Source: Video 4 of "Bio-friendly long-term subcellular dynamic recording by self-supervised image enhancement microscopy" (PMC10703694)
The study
The authors developed DeepSeMi, a neural network trained only on noisy recordings, and applied it to low-light confocal films of living cells.

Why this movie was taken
To film migrating cells for a long time at low laser power (2%). If it is Video 4, these are cultured L929 cells expressing TOM20-GFP (mitochondria, presumably green) and TSPAN4-mCherry (migrasomes, extracellular organelles of migrating cells; presumably yellow), imaged at 2 frames per second with a ×100 objective. Top panel: raw recording; bottom panel: the same field after DeepSeMi. The first frame is a wide view (scale bar 20 µm), the last a closer view (5 µm). Playback is labelled ×172; the clock reads 0 s in the first frame and 7186 s in the last.

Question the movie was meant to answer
What do the cells, their mitochondria and the TSPAN4-labelled structures do over time, and how do the raw and processed views compare?

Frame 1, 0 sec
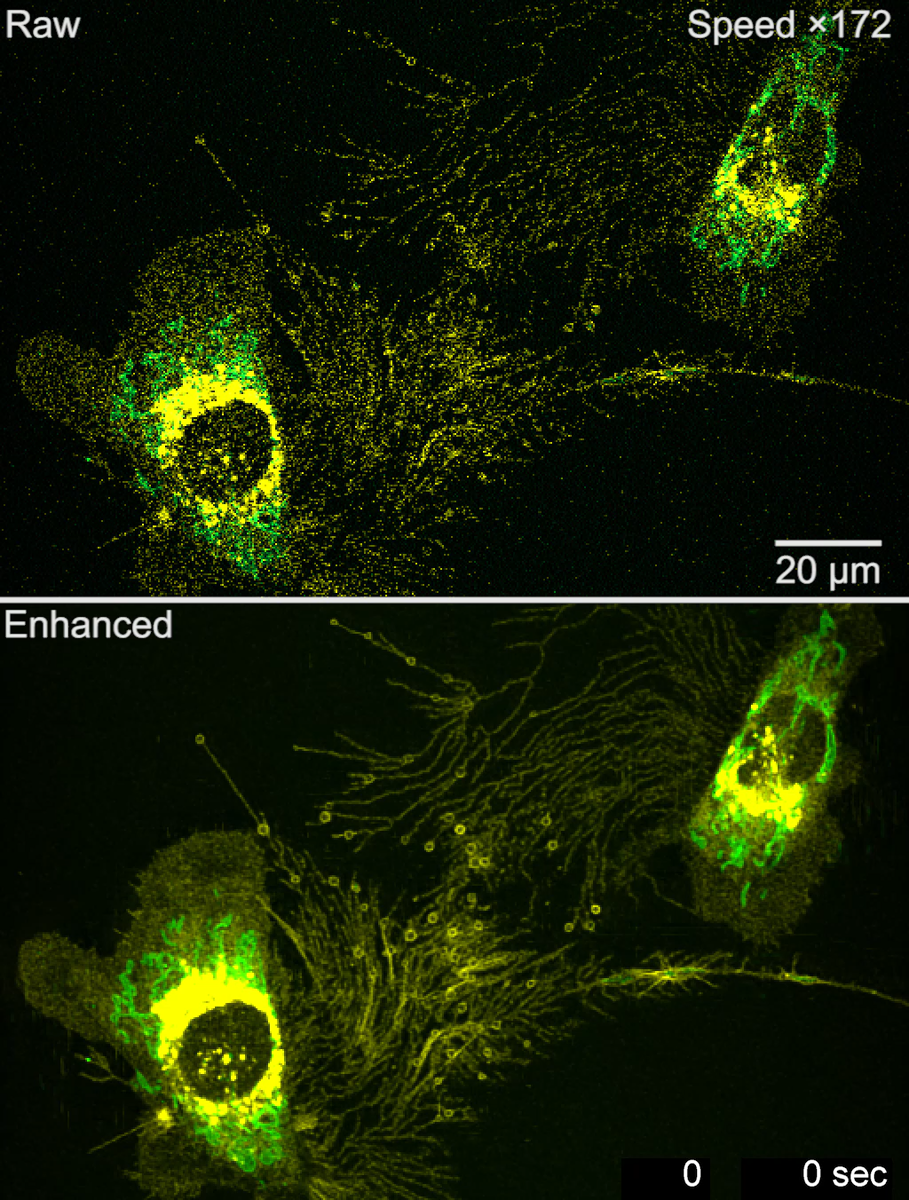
These appear to be migrating L929 fibroblasts, and the labelling fits TOM20-GFP on the mitochondrial outer membrane and TSPAN4-mCherry, a tetraspanin of the plasma membrane and endolysosomes. In other work, a migrating fibroblast pushes out a lamella at the front while its rear withdraws, drawing still-attached membrane into retraction fibres. Tetraspanin- and cholesterol-rich domains on these fibres swell into migrasomes, which can later detach or rupture. The film can test how fast fibres and migrasomes form and change while mitochondria remodel, under light low enough to spare the cells.

Both cells already look polarised. The larger one spreads two broad, fibre-free lobes on one side of its nucleus and leaves a dense fan of fibres on the other, so it has probably been moving away from that fan. The second cell also has a fan, and the two meet between them. Ring-shaped migrasomes about 2 µm wide sit along fibres and at their tips, hollow because TSPAN4 marks their membrane. A bright TSPAN4 pool, probably endolysosomal, hugs each nucleus, with tubular mitochondria around it. A thin process of uncertain ownership also carries TOM20 signal. The raw view confirms the fans and larger rings; the finest fibres rest mainly on the denoised view.

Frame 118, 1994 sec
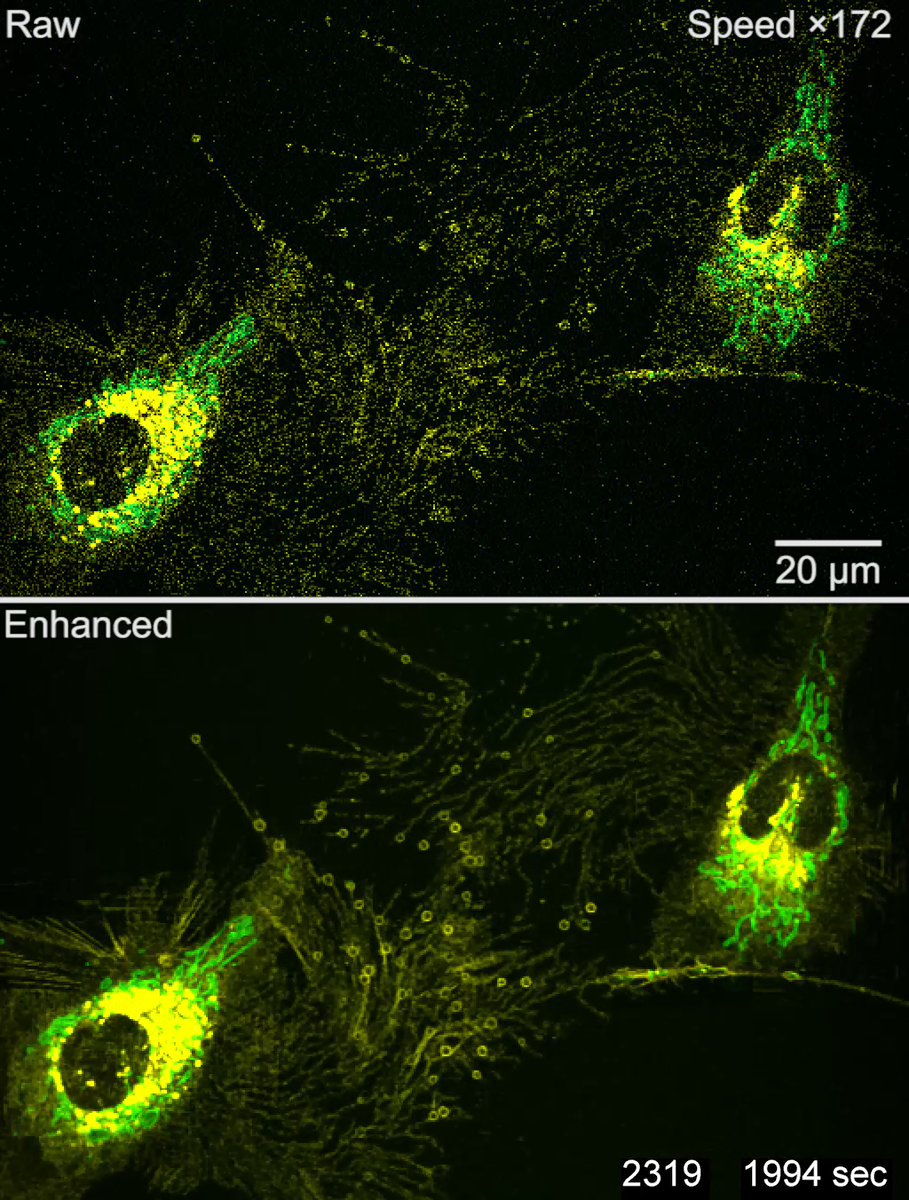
The larger cell is crawling away from its old fan and making a new one, which supports the direction inferred earlier. Its nucleus moves about 23 µm in 33 min, after a slow first 400 s. Neither of its starting lobes lasts. One collapses over roughly the first 1000 s and the other between about 1450 and 1700 s, each leaving sheaves of straight fibres where its edge stayed attached, probably as actomyosin contraction peeled membrane off adhesions. A fresh lamella spreads on the flank away from the fan from about 1250 s and becomes the front.

From about 1340 s, a process reaches from the rear back to the old fan, and its tip advances while the nucleus moves the other way, so it is not just a stretched tail. Mitochondria align along it, probably on microtubules.

In the second cell's fan, the outermost fibres break into rows of puncta between about 600 and 1000 s, in the raw view too. In other work, broken retraction fibres turn into bead-like retractosomes within minutes (PMC11473597), so these may be the same. Migrasome rings meanwhile stand out more; bleaching may add to the fibres' fading. The second cell's nucleus moves about 10 µm toward the thin process, still indented by a TSPAN4-rich band, while mitochondria stretch toward both poles.

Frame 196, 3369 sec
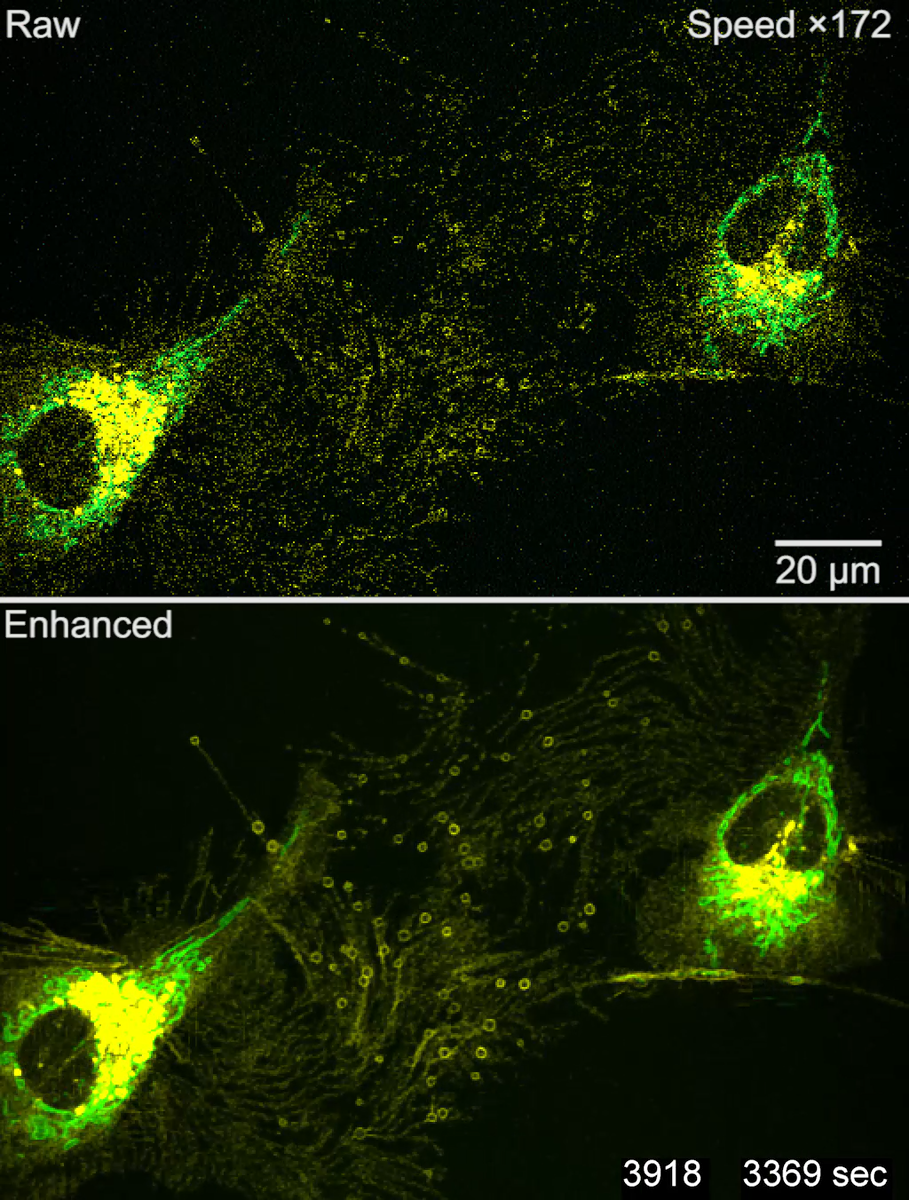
The larger cell is being drawn out between its off-field front and the process extending over the old fan. Its nucleus moves only about 9 µm in 23 min, slower than before, while the tip advances about 15 µm the other way and keeps a broad, lamella-like end, so it is probably growing by actin-driven protrusion. By about 2681 s the mitochondrial bundle in the neck has thinned to a narrow strand; later a gap opens, leaving a mitochondrion in the widened tip. Either fission or transport along microtubules could do this. The TSPAN4 pool now lies mostly on the nucleus's process side.

Most migrasomes hold their places, and the lone fibre's terminal ring stays put as the tip passes its base, so these structures remain anchored while their fibres fade and look more beaded.

The second cell spreads a lamella around its lower half as mitochondria thin out in its opposite process. One mitochondrial strand reaches the thin TOM20-positive process, which could mean continuity or only contact.

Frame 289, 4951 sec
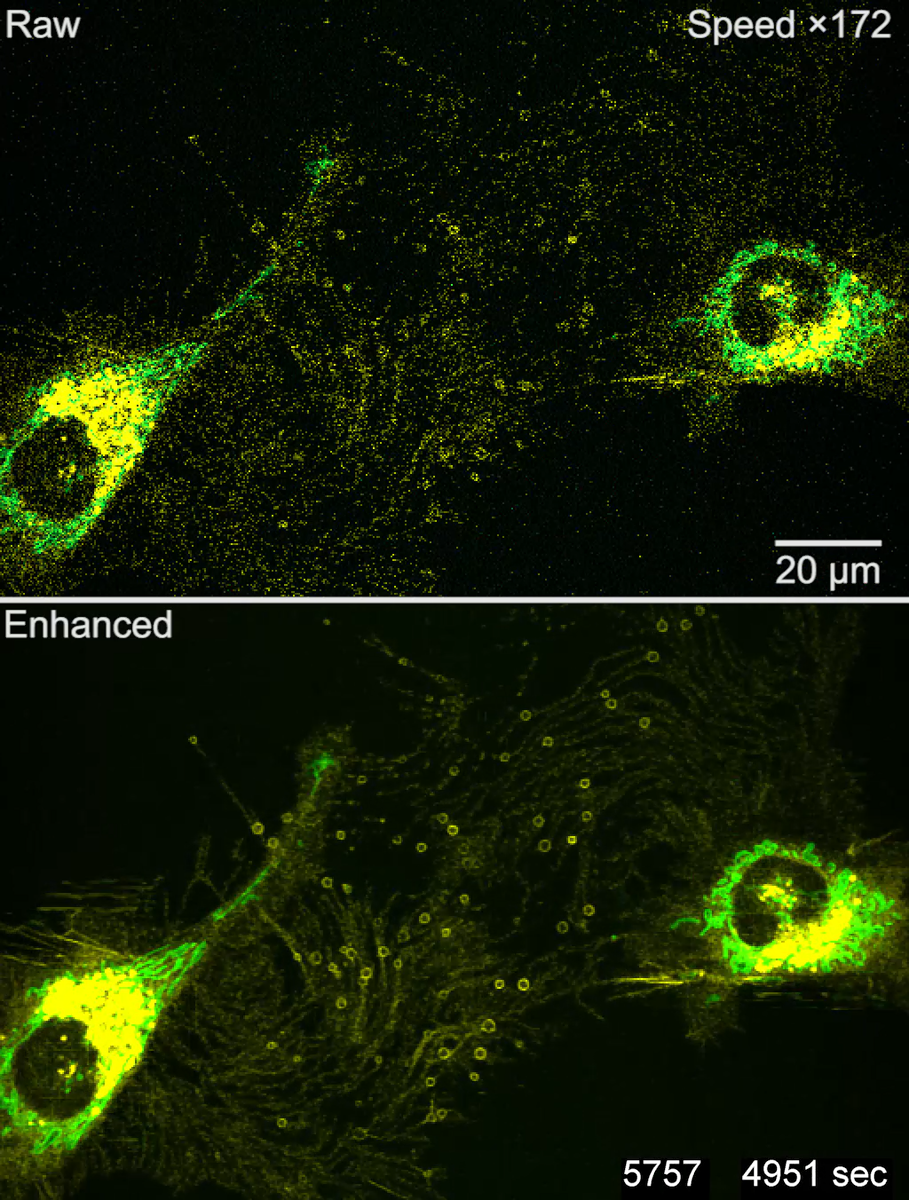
The second cell has abandoned its old long axis and repolarised. Its nucleus holds nearly still until about 3885 s, then moves roughly 15 µm away from the withdrawing process by 4951 s. The mitochondrial strand there shortens into the perinuclear network, and the nucleus rounds up, probably as rear tension is released. A side protrusion toward the old fans lets a few mitochondria in but does not become the front. Instead, mitochondria and the TSPAN4 pool shift to the opposite flank, and a faint lamella pushes past the thin process. The strand touching that process had withdrawn by 3885 s, so transient contact now seems likelier than continuity.

The larger cell's nucleus has nearly stalled, while its process gains only several micrometres. Mitochondria refill the neck and TSPAN4 puncta enter by 4160 s; the neck then thins as TOM20 signal gathers at the tip. This favours transport, though fission remains possible. Most migrasomes stay anchored.

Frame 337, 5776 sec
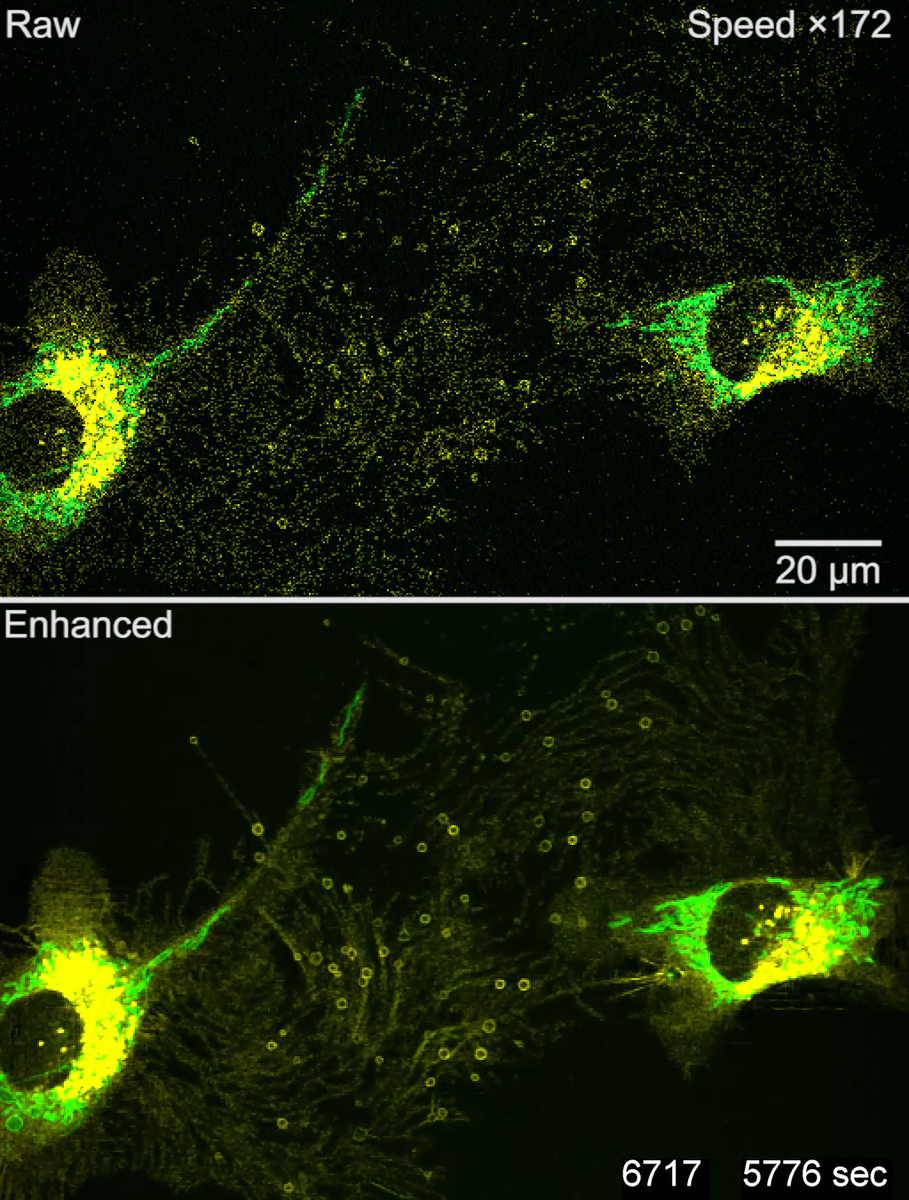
The second cell is re-elongating and sending a new protrusion onto the fan side, so the repolarisation described earlier was short-lived. A lamella spreads toward the fans, clearest from about 5363 s, and another widens below. Mitochondria enter the fan-side lamella later, changing from a perinuclear ring into bundles toward both poles; membrane protrusion apparently comes first, with microtubule transport probably following. The nucleus shifts about 6 µm back that way and loses its indentation. Two migrasomes that had stayed put appear displaced by a few micrometres once the lamella reaches them, probably dragged or pushed by it, while those beyond hold still.

The tip of the larger cell's process first makes a last advance of about 9 µm, still broad at about 5280 s, and then narrows to a thin strand by about 5550 s, so its lamella has probably collapsed. Its mitochondria advance about 15 µm, mostly by 5500 s, and line up to the tip, but by 5776 s a clear gap separates them from the group nearer the body. The body meanwhile pushes out a fibre-free, mitochondria-poor lobe beside the process, probably a new actin-driven front competing with it.

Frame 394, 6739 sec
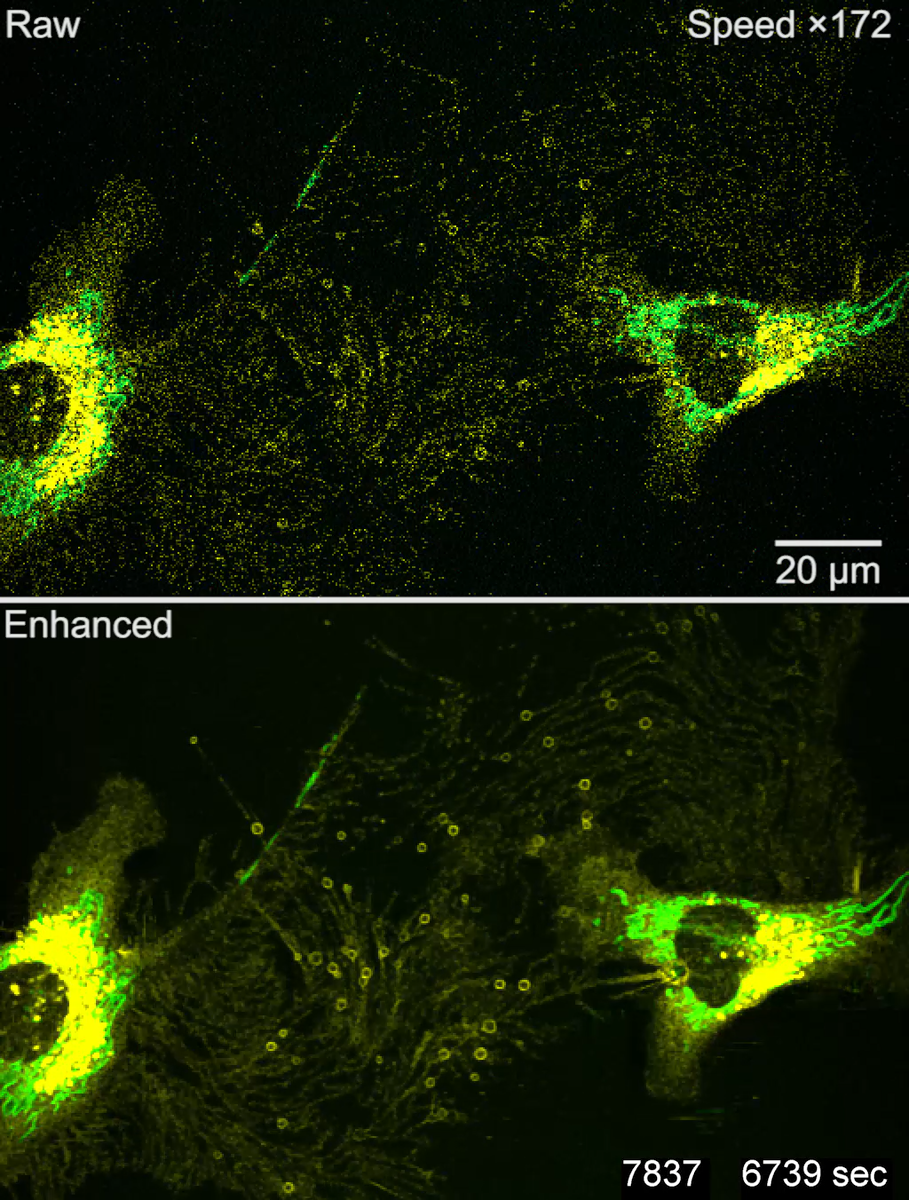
The larger cell is giving up its long process and investing in the new lobe, which supports the idea of competing fronts. The gap between the process's mitochondria, already open at 5776 s, widens: the near group withdraws into the body by about 6500 s, while the outer group is stranded and slides roughly 10 µm back. By about 6515 s that outer group has itself parted in two. The tip membrane stays put, so the shaft is probably still adherent while its mitochondria move bodyward, perhaps by dynein on microtubules or with flowing cytoplasm. The lobe meanwhile extends about 12 µm, bends toward the process and later admits mitochondria and TSPAN4 puncta at its base; again, membrane leads.

The second cell becomes triangular. Its fan-side lamella broadens and its lower lobe lengthens late, yet its fan-side mitochondria pull back while long tubules stretch into the opposite pole. Its nucleus moves about 8 µm fanward and looks smaller, perhaps from rotation or compression. Migrasomes beyond the lamella stay anchored; some in its path shift or can no longer be followed.

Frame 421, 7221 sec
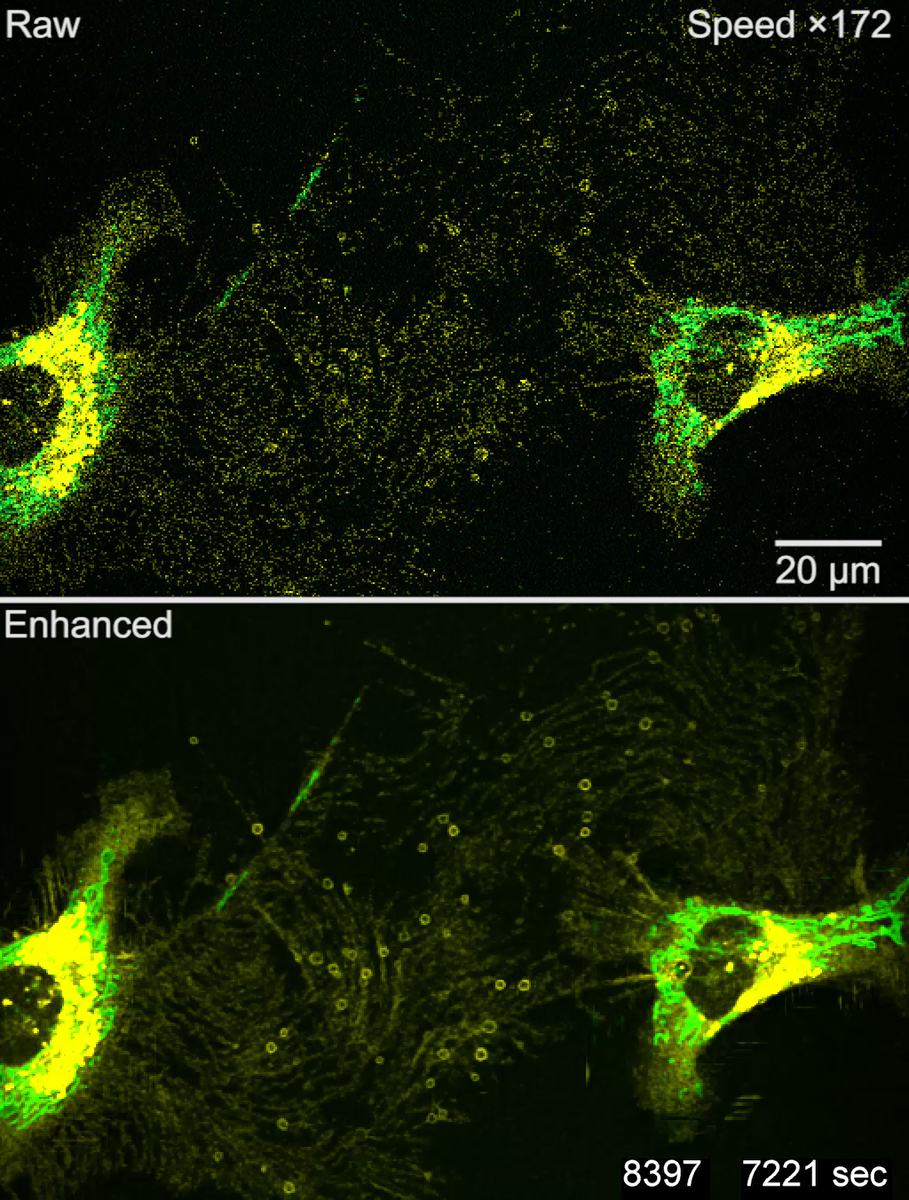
The second cell is giving up its fan-side front and elongating between its lower lobe and the opposite pole. Its fan-side mitochondria had already pulled back; now the lamella thins and withdraws from about 6911 s, leaving straight fibres by 7152 s, probably because actomyosin contraction peels membrane from adhesions. Two rings lie at the fibre ends, but displaced older migrasomes cannot be distinguished from new ones. The lower lobe extends about 7 µm as mitochondria move in, while the opposite pole's tubules gather into a thick bundle.

In the larger cell, mitochondria advance about 8 µm into the new lobe, mostly after 6911 s, again following membrane. The lobe bends further toward the old process and narrows behind a broad tip, its outer edge leaving fibres. The two stranded mitochondrial groups draw farther apart: the near group slides about 6 µm bodyward while the outer group barely moves. Such unequal motion favours motor transport over bulk flow. Most migrasomes remain anchored.

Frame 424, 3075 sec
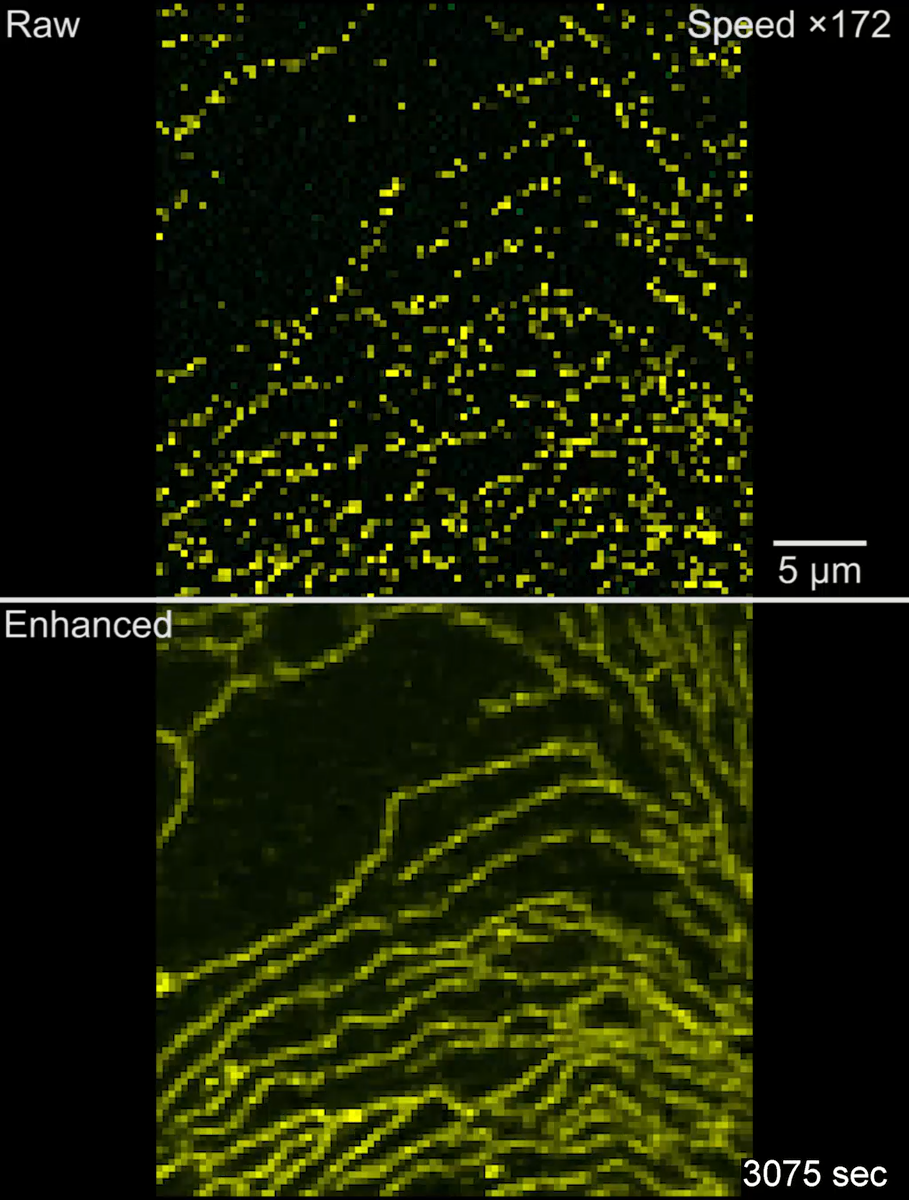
This scene does not continue from 7221 s: it enlarges part of the second cell's fan, beside the cell's old long axis. Its printed clock (3040 to 3075 s) disagrees with the wide view, where the same fibres, including those still whole over the bare area, look like this at about 600 to 640 s. The clock in this close-up therefore probably runs about 2440 s ahead, and the fibres shown are old ones already present at 0 s.

Within these 35 s the retraction fibres barely move: the sharply kinked fibre bordering the bare area keeps its bend, and a bright TSPAN4 knot at its end stays put. Fibres under tension should straighten unless held, so the kink probably marks an attachment to the substrate or another fibre. TSPAN4 lines the fibres, and no clear TOM20 signal appears, which suggests that this patch is membrane left behind rather than cell body.

The fibres run in roughly parallel arcs that crowd and apparently branch on one side, and none carries a clear migrasome ring. The knot could be an early swelling or a crossing. Small gaps and joins change within the dense region, but the raw signal is only scattered dots, so real remodelling cannot be claimed.

